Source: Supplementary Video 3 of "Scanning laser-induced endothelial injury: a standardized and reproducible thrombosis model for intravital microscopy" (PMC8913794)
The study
The authors use the 405 nm laser of a confocal microscope to injure the wall of mesenteric veins in living, anaesthetised young male C57BL/6 mice, and image platelets and fibrin at the injury.

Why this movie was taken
The file has no descriptive caption. From the file order and the supplement it is probably one of the examples of vessel wall movement (2A/2B) used to explain how vessels are chosen before injury; this is not certain, nor is it certain whether the laser is fired during the clip. The vessel is probably a mesenteric vein. Green is probably autofluorescence of the elastin fibres in the internal elastic membrane, used to find the depth of the endothelium. Magenta is probably platelets labelled with a DyLight-649 anti-GPIbβ antibody. The circle marked S1:1 appears to be the laser target region, about 75 µm across. One panel; no clock is printed and the frame interval is not known. Scale bar 100 µm.
Question the movie was probably meant to answer: does the vessel wall move during the recording, sideways or in depth, and if so, how much and in what pattern?

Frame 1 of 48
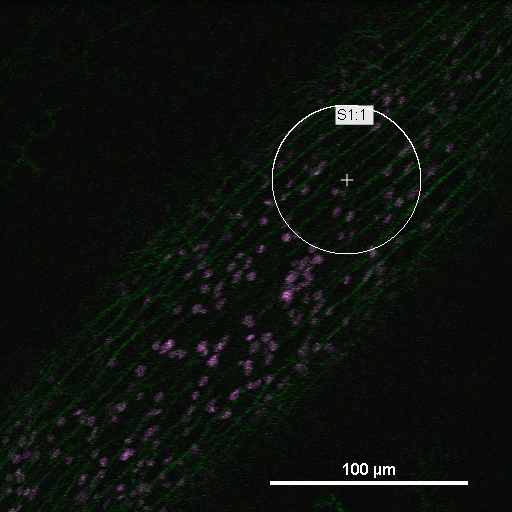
This is probably a mesenteric vein in a living mouse, optically sectioned close to its inner wall. Endothelial cells, which are unlabelled here, line the lumen and normally keep passing platelets quiescent by releasing nitric oxide and prostacyclin and by covering the collagen beneath them. Just outside them, elastin fibres let the thin wall stretch and recoil. Those fibres, seen by their probable autofluorescence, run as near-parallel strands along the vessel axis and serve as a depth marker for the endothelium. Breathing, gut peristalsis and changes in vessel tone can all shift this wall, and a shift of a few micrometres would carry the endothelium out of a laser's focus. The clip probably tests that stability.

The wall already leaves the focal plane along part of its length. Elastin is sharp across the circled target and along the flanks, but fades in the middle of the vessel beyond the circle and toward the lower end, where GPIbβ-labelled platelets are brighter and more numerous. There the section has probably dipped through the elastic layer into the lumen. Either the vein lies tilted, or it began to move while this frame was being scanned; one frame cannot separate these. The platelets appear mostly as separate spots a few micrometres across, with some loose groups but no compact thrombus at the target. Nor can one frame show whether they are flowing, rolling or attached.

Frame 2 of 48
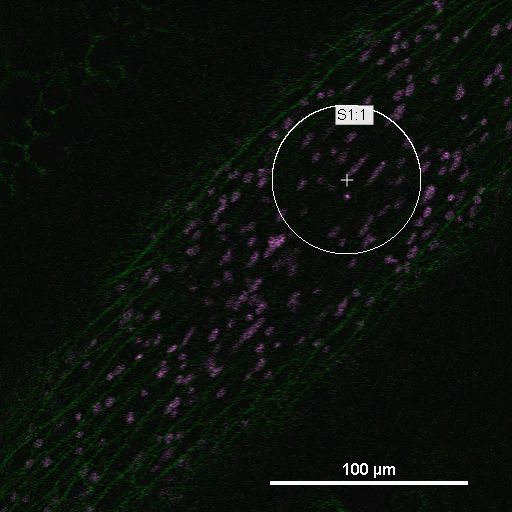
The vein wall has moved in depth, so the optical section now cuts through the lumen under the target instead of grazing the elastic layer. Elastin strands have fallen to about a third of their former strength within the circle and persist mainly along the flanks and at the lower end. The fade seen beyond the circle in frame 1 may therefore have been the start of this movement, caught late in that scan. Polygonal cell outlines, probably perivascular fat, have also become clearer outside the vein. That favours displacement or tilt of the surrounding mesentery, from breathing or gut movement, over a change in venous tone alone. The vein's flanks shift sideways by only about 2 µm or less.

Platelets in the target are about as many as before, but several are now drawn out along the vessel axis and their previous arrangement is not preserved. Most are therefore probably being carried by blood and smeared during scanning; the longer streaks fit faster flow farther from the wall. No compact thrombus has formed, and the unchanged number at the target gives no hint of adhesion after injury.

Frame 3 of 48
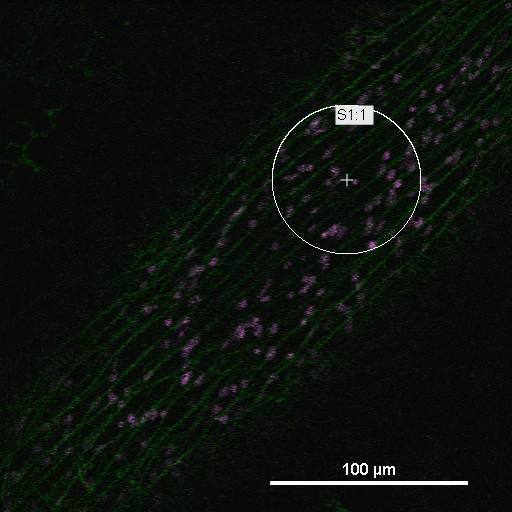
The vein wall has moved back through the focal plane, so the section again grazes the elastic layer. Elastin strands now run unbroken across the target and along most of the vein's midline, where frame 2 showed mainly blood. The fat-like outlines outside the vein have faded as the wall returned, and the remaining piece sits almost where it was. This strengthens the case that vein and mesentery move together, mainly in depth. A reversal within one frame interval suits breathing better than slow drift, but three frames cannot establish a rhythm.

Platelets within the target are now mostly short spots or small clusters rather than long streaks. The section probably samples slower blood beside the endothelium, where wall drag reduces flow, although brief margination or rolling is also possible. Their arrangement has changed again, and none can be confidently followed as attached. With elastin continuous and no growing aggregate, the target shows no sign of injury.

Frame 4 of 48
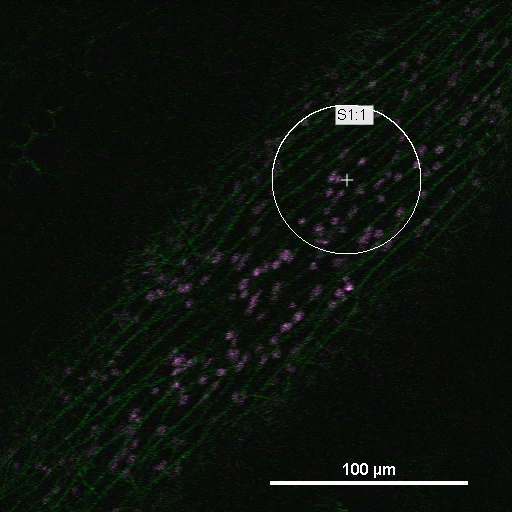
The vein wall has stayed close to the same depth for the first time, while the blood beside it kept moving. Elastin strands cross the target almost as before and still fade along the midline just past it, and the remaining fat-like outline outside the vein has barely shifted. Wall motion is therefore intermittent, not a steady drift. In anaesthetised mice, breaths are brief and separated by longer rests, so both frames may fall in a rest. Equally, they may happen to catch the same phase of a faster cycle.

With the wall this steady, a depth change no longer readily explains the rearranged platelets, which strengthens the case that flow carries most of them. The loose group in the lower part of the target is gone from its place, so it was probably passing through, not an anchored aggregate. A pair near the crosshair lies close to an earlier pair, but identity is uncertain. Platelets are not accumulating at the target.

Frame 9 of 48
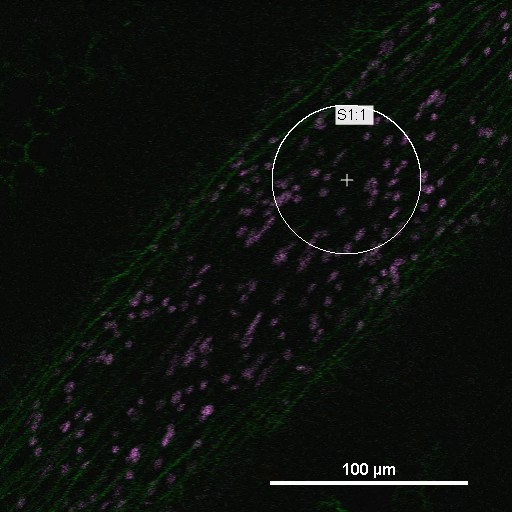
The vein wall rests at one depth, then makes a second brief excursion. Through frame 8 the elastin strands kept crossing the target at nearly the same focus; by frame 9 they had faded from most of the circle and the midline, remaining mainly along the flanks and toward the vein's upper end. Fat-like outlines outside the vein reappear more fully without much sideways shift, so the surrounding mesentery is again moving with the vein, chiefly in depth. If this is the near wall, it has moved toward the objective.

Six frames of near-stillness between two abrupt excursions favour the rest between breaths over a chance match to a faster cycle. A gut contraction remains possible, since two events seven frames apart do not prove a rhythm.

During the rest, platelets near the crosshair changed in every frame and none stayed put, so the earlier pair was probably not firmly attached. The longer streaks now fit faster blood deeper in the lumen; nothing suggests thrombus growth.

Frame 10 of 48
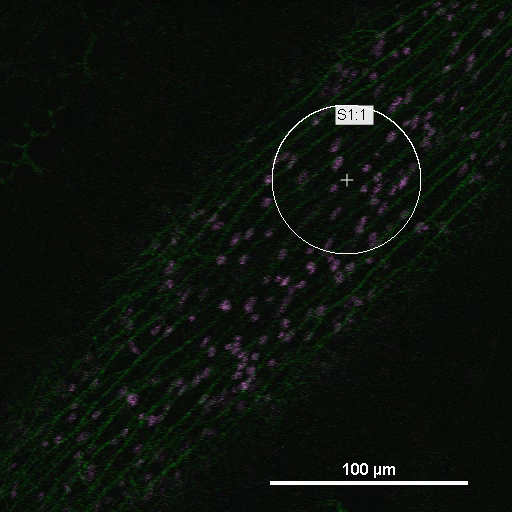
The vein wall has returned most of the way to its resting depth as the second excursion ends. Elastin strands again cross the target at about three-quarters of their resting strength, still weakest just beyond the circle, while the fat-like outlines outside the vein have thinned without moving far sideways. As in frames 2 and 3, the wall at the target left focus for one sampled frame and had largely recovered by the next. This repeated brief displacement after a longer rest strengthens the case for breathing moving the vein and mesentery together. Gut contraction is less likely but still possible without a frame interval or a third event.

With the section back near the wall, the long platelet streaks have given way to shorter spots, consistent with slower blood there. A loose platelet chain now lies near the flank outside the target. It was absent from that place one frame ago, so it could be passing or briefly rolling; a single frame cannot show adhesion. The target itself has no growing aggregate.

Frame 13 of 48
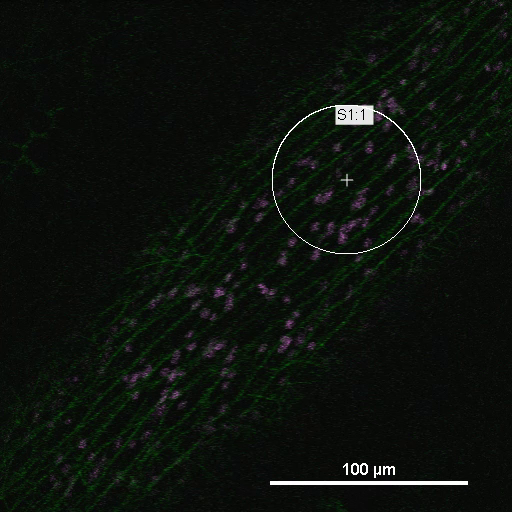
The vein wall is in another rest phase after settling the last of the way. Since the rapid return, elastin strands have become more continuous across the target and through the midline just beyond it, while the fat-like outlines outside the vein have faded further with little sideways shift. Most of the return was fast, and the small remainder took about two more frames. This would fit mesentery recoiling quickly as a breath ends, then relaxing viscoelastically, though slow drift in focus could look the same. Fine oblique fibres along the flanks are also clearer, probably outer-wall connective tissue.

Platelets keep being exchanged. The flank chain was gone one frame later, so it was not firmly attached, and another loose group that followed beside the target also dispersed within a frame. The small cluster now in the lower target is equally new. With elastin there unbroken, it is no evidence of injury or a growing thrombus.

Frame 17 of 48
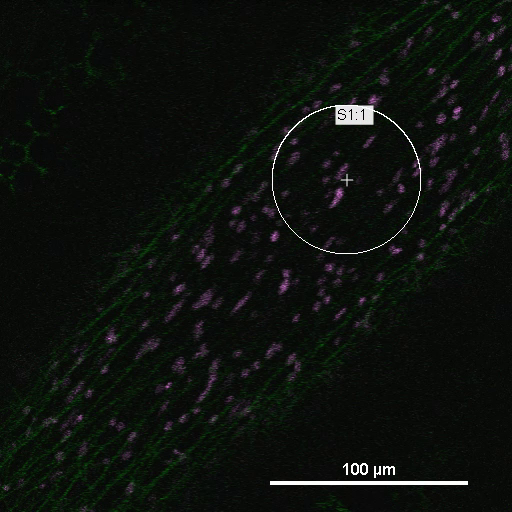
The vein wall has made a third brief excursion in depth. Through frame 16 the elastin strands kept crossing the target with little further settling, which weakens slow focal drift as an explanation. Toward the vein's lower end, however, they had already lost about a quarter of their strength in frame 16, so the wall probably began to move before that scan finished. In the current frame they have nearly vanished from the target and midline and remain along the flanks, while the fat-like outlines outside the vein have returned almost in place. Vein and mesentery have again moved together with little sideways shift.

The target has lost focus at frames 2, 9 and 17, seven and eight frames apart. This near-regular spacing favours a repeating driver, most likely breathing. Rhythmic gut contraction also fits, and without a frame interval the spacing gives no rate.

Platelets are again drawn out along the vessel axis, as expected for faster blood deeper in the lumen. The cluster in the lower target rearranged within a frame and was gone by frame 15, so it was not a growing thrombus.

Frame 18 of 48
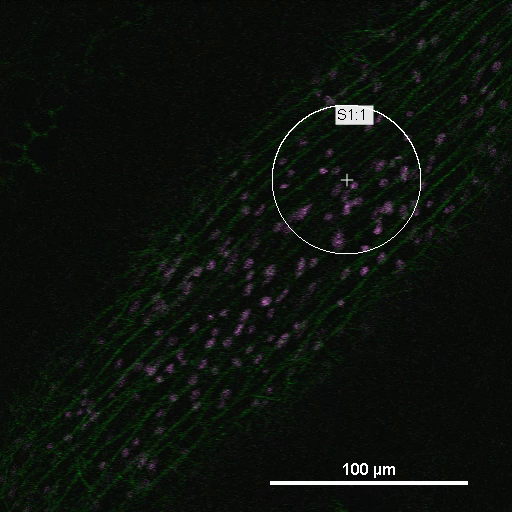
The vein wall has sprung most of the way back, so the third excursion lasted little more than one frame: it showed in the lower vein late in frame 16, at the target in frame 17, and is nearly over now. Elastin strands cross the target again but remain weak along the midline just beyond it, and some fat-like outline persists outside the vein almost in place. This matches the incomplete return at frame 10 and fits mesentery recoiling quickly after a breath, perhaps with a small remainder still to settle. The repeated form strengthens the case for a cyclic driver, though rhythmic gut contraction is not excluded.

Platelets are mostly short spots again, as expected in slower blood near the endothelium. They are now more numerous in the target than when the section lay deeper, although fewer over the vein as a whole, so the number at the target is a poor guide to depth. Red cells normally push platelets toward the wall (PMC8539585), which may contribute, but chance variation in flow could also explain it. The branched group below the crosshair is new, and one frame cannot show adhesion.

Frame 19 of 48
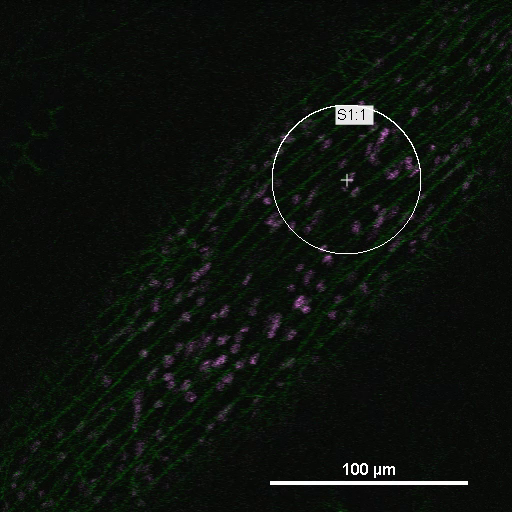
The vein wall is settling the small remaining distance to its resting depth, as the previous note suggested it might. Elastin strands have become more continuous across the target and into the midline just beyond it, and the fat-like outline outside the vein has thinned almost in place. A fast return followed by a smaller one also came after the second excursion. That repeat favours viscoelastic recoil of the mesentery after each breath over independent focal drift, although a gut contraction could relax in the same way.

Platelets have thinned out in the target and especially just beyond it, probably in part because more of the section now lies within the wall than in blood. The branched group below the crosshair has gone, so it was not a stable aggregate. A compact cluster farther along the midline is new and may only be passing. With elastin intact in the target, there is still no sign of injury.

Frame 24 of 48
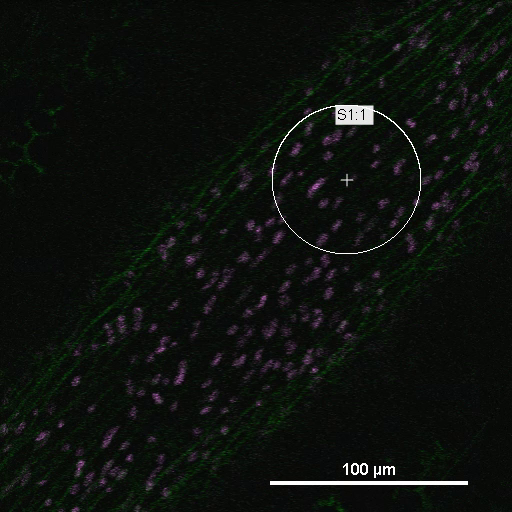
The vein wall has made a fourth depth excursion after another rest. Elastin strands kept crossing the target through frame 23; now they have largely faded there and along the midline, persisting on the flanks and toward the upper end, while fat-like outlines spread outside the vein with about half a micrometre of sideways shift. Excursions reached the target at frames 2, 9, 17 and 24, seven, eight and seven frames apart, as expected from a steady rhythm that is not a whole number of frames. Breathing is still the likeliest driver, mainly because the movement is so brief compared with the rest. Evenness alone does not exclude the gut, since mouse intestine can contract steadily at about 37 per minute (PMC7817771), and the true rate remains unknown.

Platelets are now numerous and mostly short rods, not the long streaks of earlier excursions. The section probably lies just inside the endothelium, in slower blood where red cells push platelets outward. About twice as many are visible over the vein as a frame ago, although the number in the target has changed little, because more of the section now lies in blood. The compact midline cluster left its place within one frame, so it was passing, and nothing accumulates at the target.

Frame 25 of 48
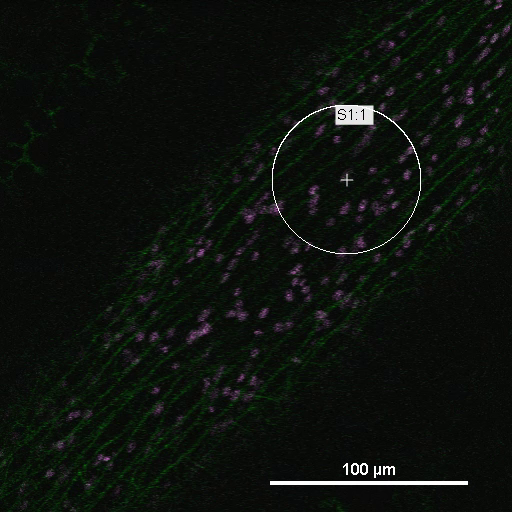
The vein wall is recoiling from its fourth excursion, and the lower vein has recovered further than the upper. Elastin strands are back to nearly full strength toward the lower end, but only about two-thirds of it in the target, and stay weak along the midline just beyond it. Fat-like outlines beside the upper vein are sharper than a frame ago, still almost in place. If the section is scanned from the upper end down, this is the tail of the same movement: frame 24 began before the upper vein had moved, and this frame began before it had recovered. The excursion would then last about one frame. A passive mesentery springing back after each breath fits this, though rhythmic gut contraction is not excluded.

Platelets are fewer over the vein than a frame ago and gather mainly where elastin is weakest. That fits a curved wall not quite back in focus: the section passes through wall at the flanks but still cuts near-wall blood at the midline. Several platelets lie in loose groups, including a short chain beside the crosshair and a cluster at the target's edge. These groups are new, and one frame cannot separate passing neighbours from brief rolling. Elastin across the target gives no sign of injury.

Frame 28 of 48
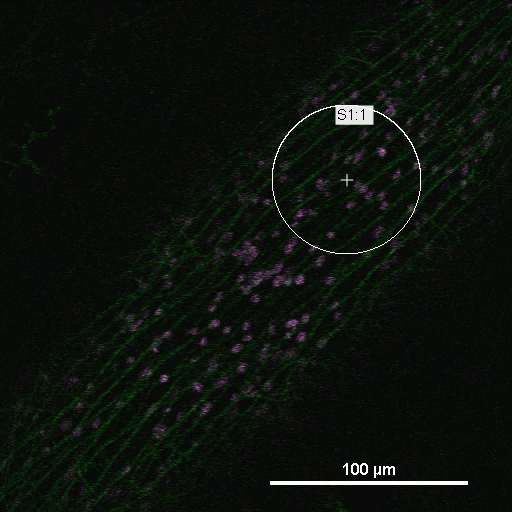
The vein wall is settling into its fourth rest, again making up a small remainder after the fast recoil. Over three frames, elastin strands have become more continuous across the target, the fat-like outline outside the vein has thinned almost in place, and fine oblique fibres have sharpened along the flanks, as they did by frame 13. The same slow finish has now followed three excursions, which fits passive, viscoelastic mesentery better than focal drift. If the driver is breathing at the spacing seen so far, the next excursion should fall near frame 31 or 32.

Platelets are still being exchanged by flow. The chain beside the crosshair and the cluster at the target's edge were both gone by frame 26, so neither was firmly attached. An elongated group now lies just beyond the target, where midline elastin remains weakest and the section probably still enters near-wall blood. It was absent one frame earlier, so it may be passing neighbours or a brief loose aggregate. The target shows no accumulation.

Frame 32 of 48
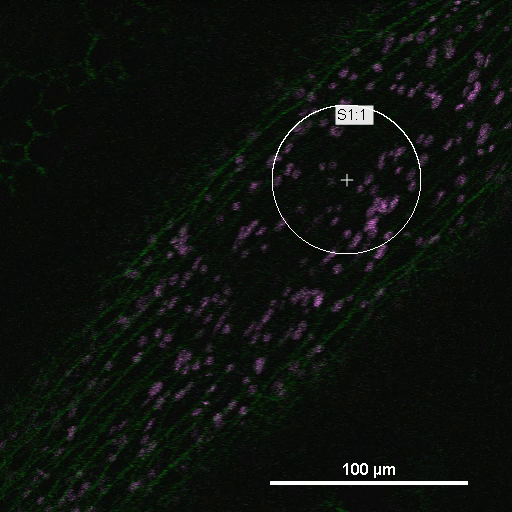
The vein wall has made a fifth depth excursion, in the window predicted from a breathing-like rhythm. Elastin strands kept crossing the target through frame 31, but by then they had already faded by about 40% toward the vein's lower end; now they have gone from the target and the upper midline, and have partly recovered lower down. Fat-like outlines have spread outside the vein with about 1 µm of sideways shift. A brief movement beginning late in one downward scan and ending late in the next would give this order, as frames 16 and 17 also suggested, so most of the apparent tilt is probably scan timing. Spacings of seven, eight, seven and eight frames average 7.5. Such regularity fits breathing, though gut contraction can be regular too, and the next excursion should fall near frame 39 or 40.

Platelets are numerous but leave a sparse patch around the crosshair and along the midline beyond. The section probably lies deepest there, where red cells, which tend to displace platelets toward the wall, would leave fewer; uneven flow could do the same. The elongated group was gone by frame 29. The large group in the lower target was absent at frame 31, so it is probably passing, though one frame cannot exclude brief adhesion.

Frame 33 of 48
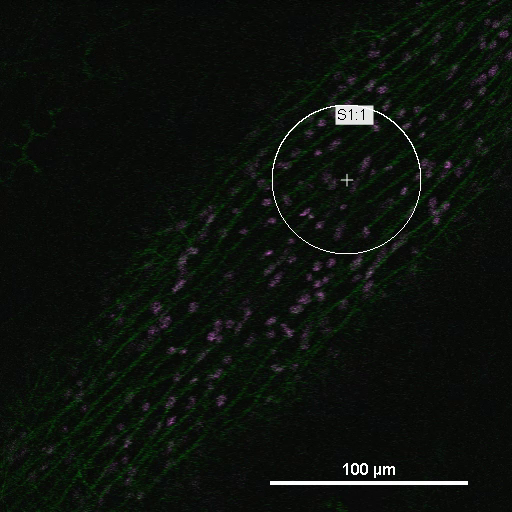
The vein wall has recoiled most of the way to rest, so the fifth excursion, which began in the lower vein late in frame 31, lasted little more than one frame. Elastin strands run through the target again but stay weak along the midline just beyond it, and a remnant of the fat-like outline persists outside the vein almost in place. An incomplete first return has now followed every excursion, as expected if each breath displaces a passive mesentery that springs back quickly and then settles. For laser targeting, the endothelium would be near focus for most of the cycle but briefly replaced by blood.

The large platelet group in the lower target has gone, leaving separate spots among intact elastin, so it was not a firmly anchored aggregate. Elongated, paler signals lie along both flanks, parallel to the strands; they may be platelets overlapping elastin or autofluorescent cells in the wall. If they are wall cells, they should keep their places during the coming rest.

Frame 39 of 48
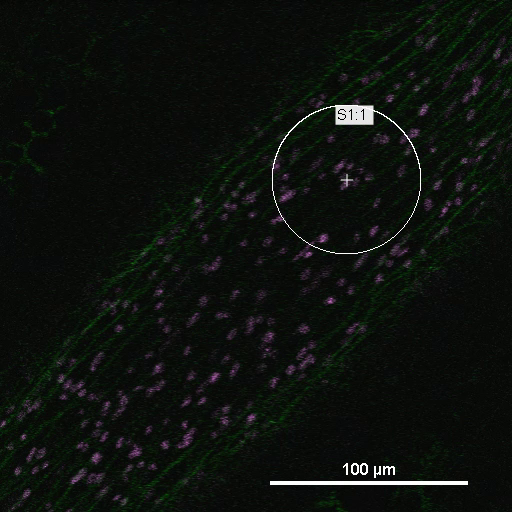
The vein wall has made a sixth depth excursion, again when a breathing-like rhythm predicted it. Elastin strands kept crossing the target through frame 38, then faded from its lower part and along the midline beyond, leaving a platelet-filled lumen between elastin-lined flanks. Fainter strands remain in the upper target and the vein's upper end is intact, as at frames 9 and 24. The movement therefore probably began partway through a downward scan, with any true tilt adding little. Spacings of seven, eight, seven, eight and seven frames make irregular gut contraction a weaker explanation, but not a regular one, and still give no rate.

The paler flank signals did not keep their places during the rest, so most were probably platelets, not wall cells. Beyond the target, platelets crowded the midline at frames 36 and 37 but rearranged between them and had spread out by frame 38, suggesting a passing dense patch of blood. The small lower-target cluster of frame 38 has also gone. The excursion could hide attached platelets, but no growing thrombus preceded it.

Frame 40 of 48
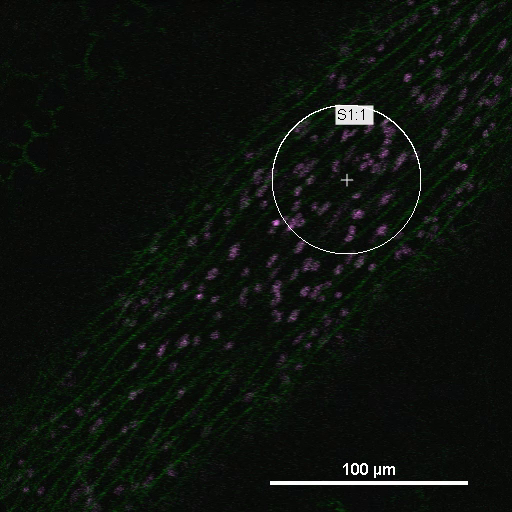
The vein wall is recoiling from its sixth excursion, and as after the fourth the lower vein has recovered first. Elastin strands are back at full strength toward the vein's lower end, yet remain weak in the target and faintest just beyond it. The fat-like outline beside the upper vein is sharper than a frame ago and almost in place, while the fat near the lower end has largely faded. If the scan runs downward, the recoil simply continued while the frame was being recorded. That reading also suits frame 39, where strands survived in the upper target but not below, and frames 16 and 31, where the lower vein faded before the target did. One end of the mesentery springing back first is therefore the weaker explanation.

Platelets crowd the target, about twice as many as a frame ago, and the stretch just beyond it, where the section probably still cuts slow blood beside the endothelium. The groups and short chains there, including one at the target's edge, are new. They may be neighbours in flow or briefly rolling, and cannot yet be called adhesion or injury.

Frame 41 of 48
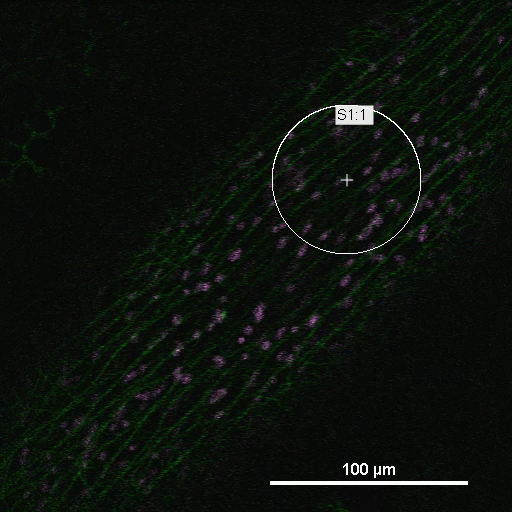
The vein wall is making up the small remainder of its sixth recoil, the same slow finish that followed earlier excursions and that fits viscoelastic mesentery relaxing after a breath. Elastin strands have become more continuous across the target, while the fat-like outline beside the upper vein has thinned almost in place. The wall still looks weakest along the midline just beyond the circle, as it does through the rests, so that dip is probably standing curvature or a slight tilt. The upper vein has now caught up with the lower, as expected if frame 40's wider unevenness came mainly from scan timing.

Platelets have thinned out in the target as the section moved back toward the wall, and most groups and chains there have gone. Two elongated platelet signals, one at the target's lower edge and one beyond it, lie within about 2 µm of similar signals a frame ago. They are probably replacements: about one platelet in twenty has a neighbour that close in the previous frame, no more than between frames far apart. The elongated group in the lower target is new, and nothing indicates a growing thrombus.

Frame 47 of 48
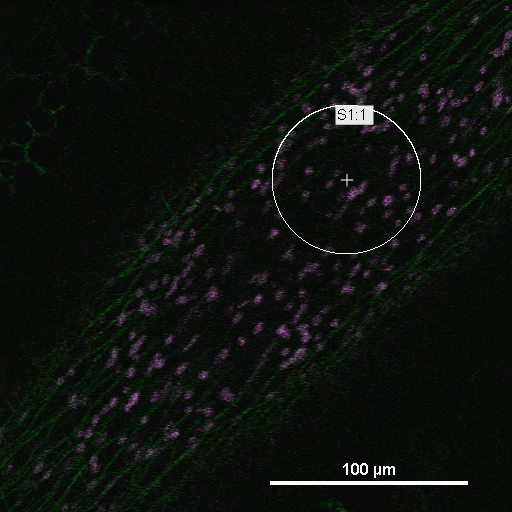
The vein wall has made a seventh depth excursion, after elastin strands kept crossing the target through frame 46. Elastin now fades throughout the target and the midline beyond, while the fat-like outlines outside the vein strengthen almost in place. The spacings alternate seven and eight frames, as expected from a steady cycle of about 7.5 frames. Because each movement fills only about one frame of that cycle, breathing remains the best explanation.

A half-frame remainder would catch successive breaths at different points of the scan. That fits strands surviving toward the upper vein at frames 9, 24 and 39 but fading first toward the lower end before frames 17 and 32. Here elastin is strongest at both ends of the vein, as if the movement began and largely ended within one scan. Much of the apparent tilt is therefore probably scan timing.

Platelets fill the lumen, mostly as short rods with a few faint axial streaks, suggesting mainly slow, near-wall blood. During the rest their arrangement changed every frame, and the elongated signals from frame 41 could not be followed, which weakens the idea that they were held. The group near the crosshair is new; the preceding rest showed no growing thrombus.

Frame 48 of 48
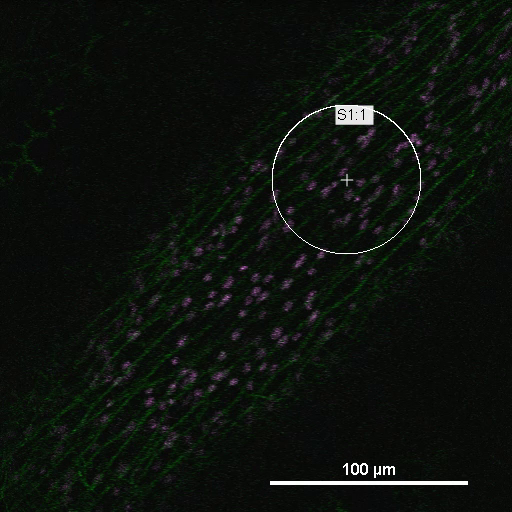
The vein wall is recoiling from its seventh excursion, and as before the fast part took one frame. Elastin strands cross the target again at about nine-tenths of their resting strength and stay weakest along the midline just beyond it, and the fat-like outline beside the upper vein has dimmed almost in place. If earlier cycles are a guide, a small, slower settling would follow.

Platelets just beyond the target are mostly short, separate spots, as expected in slow blood beside the endothelium. The group near the crosshair has gone, so it was probably passing.

Overall, vein and mesentery moved together, mainly in depth and briefly, about every 7.5 frames, probably with breathing. Sideways the tissue moved only about 1–2 µm, and between excursions the wall came back to the same place and depth, with no measurable drift. Elastin in the target recovered each time and no thrombus grew, so there is no sign of injury. The size of the depth shift cannot be measured from one optical plane.

